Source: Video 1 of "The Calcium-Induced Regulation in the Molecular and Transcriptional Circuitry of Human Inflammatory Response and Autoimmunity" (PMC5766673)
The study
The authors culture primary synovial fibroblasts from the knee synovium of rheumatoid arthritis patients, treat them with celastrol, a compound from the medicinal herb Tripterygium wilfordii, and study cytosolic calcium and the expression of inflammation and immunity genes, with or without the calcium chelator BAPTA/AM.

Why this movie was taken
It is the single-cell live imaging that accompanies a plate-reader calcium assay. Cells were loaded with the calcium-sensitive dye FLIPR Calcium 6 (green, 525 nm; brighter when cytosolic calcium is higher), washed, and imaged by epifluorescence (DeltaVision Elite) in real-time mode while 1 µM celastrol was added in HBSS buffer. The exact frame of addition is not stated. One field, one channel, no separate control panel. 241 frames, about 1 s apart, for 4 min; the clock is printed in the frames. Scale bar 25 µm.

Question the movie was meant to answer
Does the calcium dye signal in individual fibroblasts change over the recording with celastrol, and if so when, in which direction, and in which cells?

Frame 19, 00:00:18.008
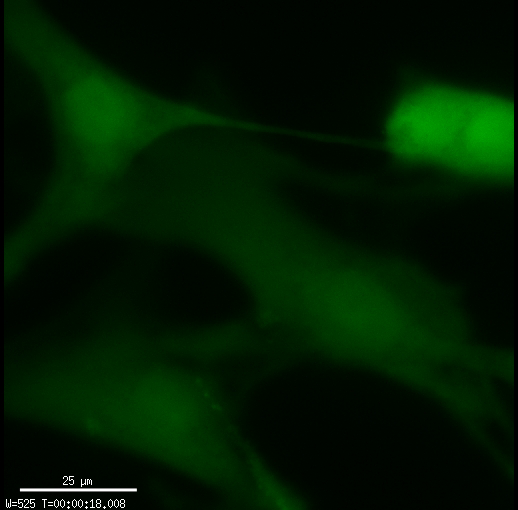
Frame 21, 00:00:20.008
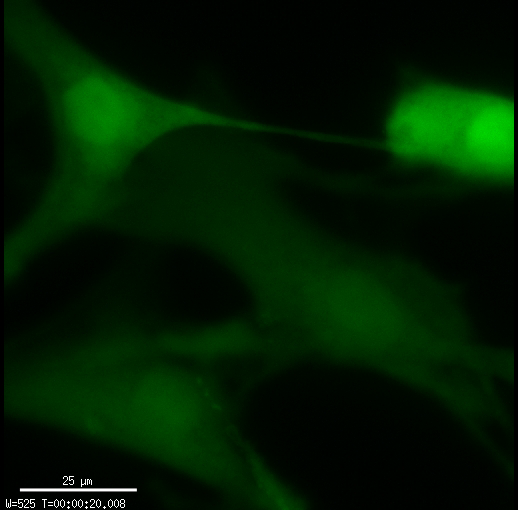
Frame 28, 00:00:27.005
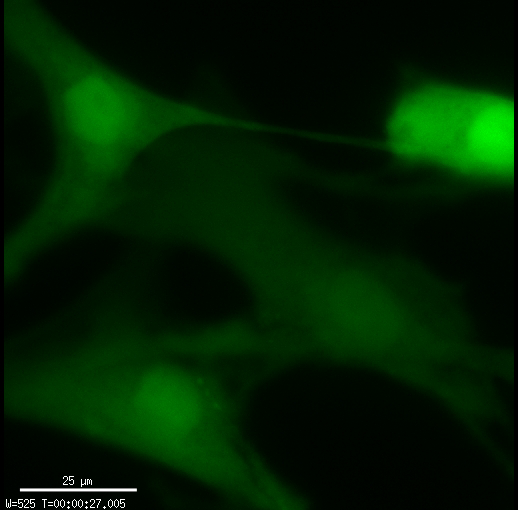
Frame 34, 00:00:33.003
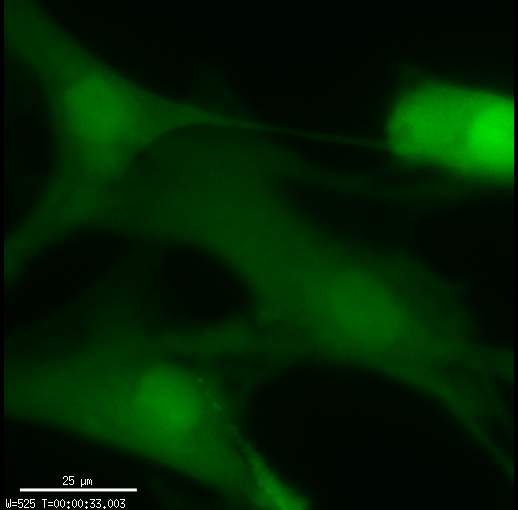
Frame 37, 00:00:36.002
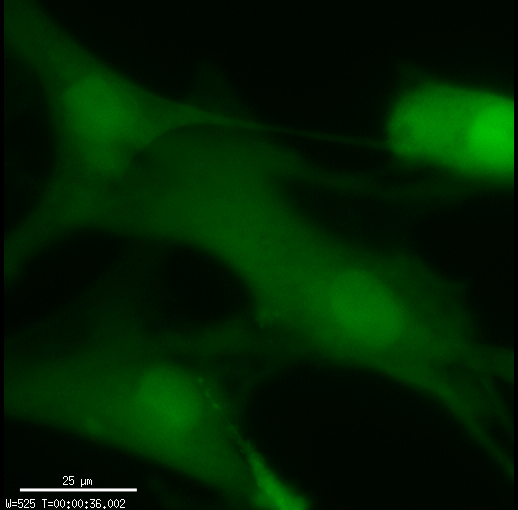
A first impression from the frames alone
Every fibroblast gives one calcium rise, but with an ordered stagger and different slopes. Seen: the compact cell is clearly raised by 18 s, the thin-process cell by 20 s, the lower nucleus by 27 s, and the central cell only from about 29 to 33 s, peaking near 39 s when the compact cell is already fading. The central cell stays dim at 20 and 27 s, so a lamp, exposure or global background change cannot make the pattern. Inference: either one stimulus (celastrol or flow) meets cells of differing sensitivity, or the signal is partly relayed. Celastrol cannot be separated from handling, because the addition is unlabelled and there is no buffer-only field.

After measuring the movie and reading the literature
Neighbouring joint fibroblasts light up seconds apart
In one field of arthritis fibroblasts, six cells or cell parts show calcium rises within about 20 seconds of an apparent disturbance of the dish, with half-rise times up to 16 seconds apart, and the movie cannot show whether the drug or the handling caused them.

Nothing here tests cause: there is one field, no buffer-only control and no stated time of addition.

The stagger itself is real. All six units that can be separated rise after frame 16, and their half-rise times run from frame 18.6 in the compact cell through 20.2 to 20.4 in the branch and thin-process cell and 24.4 in the lower nucleus to 34.5 in the central cell. Moving the measurement boxes changes these by about 0.2 frame. Slopes differ about fourfold. Saturation, repeated frames and a global lamp change do not explain it.

Three corrections narrow the claim. First, three of six units are fast, one is a slow ramp, one rises in two steps and only the central cell is cleanly late. Second, "one rise" fails: four of six units have other events, the central cell being already in decline at frame 1 and rising again near 131; a stricter detector finds later rises in only two. Third, there are not just four units, since a branch and an edge process keep their own time.

The movie holds a likely mark of the addition. Background steps occur at frames 16-20 and 26-29 and nowhere else. I infer handling; a display or lamp change is possible. They also distort the signal by 10-20%, so small shared steps there are not calcium evidence.

My reading is one stimulus met by cells of differing latency. Against a simple spreading wave, onset does not rank with distance by either measure, and the nearest cell is last. With five units this is weak, and relay along contacts stays open: the thin process touches the compact cell and is early. Activity outside the window speaks for partly spontaneous firing in the central cell.

Drug or handling is undecided. The first cell rises 1-2 s after the background steps, much sooner than the plate-reader climb in Fig 1A, but the assays differ. Mechanical puffs raise calcium in these cells, though by focal gas and with a smaller change.

The paper reports the rise, not the order. Its Fig 1B has late peaks that no region of this file shows, so the plotted trace seems to come from elsewhere.

Mixed latency under one stimulus is known, most closely in urothelial cells (PMC4387530). What remains new is only this cell type and compound, in one field. A timed buffer addition followed by celastrol on the same cells, imaged faster, with and without apyrase or a gap-junction blocker, would decide it.

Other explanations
1. Relay between cells for some part, about 20%. For: the thin process touches the compact cell and half-rises within 2 frames of it, so by contact it is the nearest and it is early; the central cell's low-right corner is early (31.4 against 34.1), possibly an entry site or an overlapping process. Against: no distance order for 5 units. Direction inside the thin cell is not resolved at 1 s. Contact order was not tested: no blocker and too few contacts.
2. Spontaneous activity, about 10% for all units, about 30% for the central cell. For: 4 of 6 units have other events. Against: compact and thin cells rise once in 4 min, just after the background steps.
3. Recent activity delays the central cell, about 15%. For: its falling signal at frame 1. Against: the branch also falls early (F1/F6 1.21) yet is fast, so 1 for and 1 against; that branch ROI may contain overlap.
4. Lamp, display or focus as the whole cause, under 3%: the display steps are field-wide and simultaneous, half-rises are not.
5. Drug front sweeping the field, about 5%: background changes in the same frame in all patches and onset follows no spatial order.

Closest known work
Nearest: PMC4387530 (opened). Same: one ATP wash gives immediate, slow and absent responders and spiking in one monolayer; after wounding, peak time has no obvious relation to distance near the edge. Differs: urothelial cells, ATP or wounding, minutes, 114 and 253 cells. Left as new: only that RA synovial fibroblasts in one celastrol field show it.
PMC11957775 (opened, passages): a focal nitrogen-gas puff as shear stress raises calcium in normal and RA synovial fibroblasts, immediately and for tens of seconds. Differs: one targeted cell, ratio 1.18, no drug. My first draft called this a buffer puff; that was wrong.
PMC5199124 (opened, passages): ATP responses in MCF10A cells differ through pre-existing states.
PMC5640625 (abstract only): astrocyte waves by gap junction and ATP.
PMC5766673 (source, opened, passages): average rise only.

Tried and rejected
Distance-ordered wave: no rank relation, centre to centre or edge to edge. Wave direction inside cells: not resolved, apart from the ambiguous low-right corner. Focus jump from edge positions: confounded by brightening; the lower-edge sharpness ratio in a check gave negative values and was dropped. Matching Fig 1B to the movie: failed. Background event elsewhere in the movie: none. Searches for celastrol-SERCA-calcium and for pipetting-only responses: only the source and PMC11957775 were close.

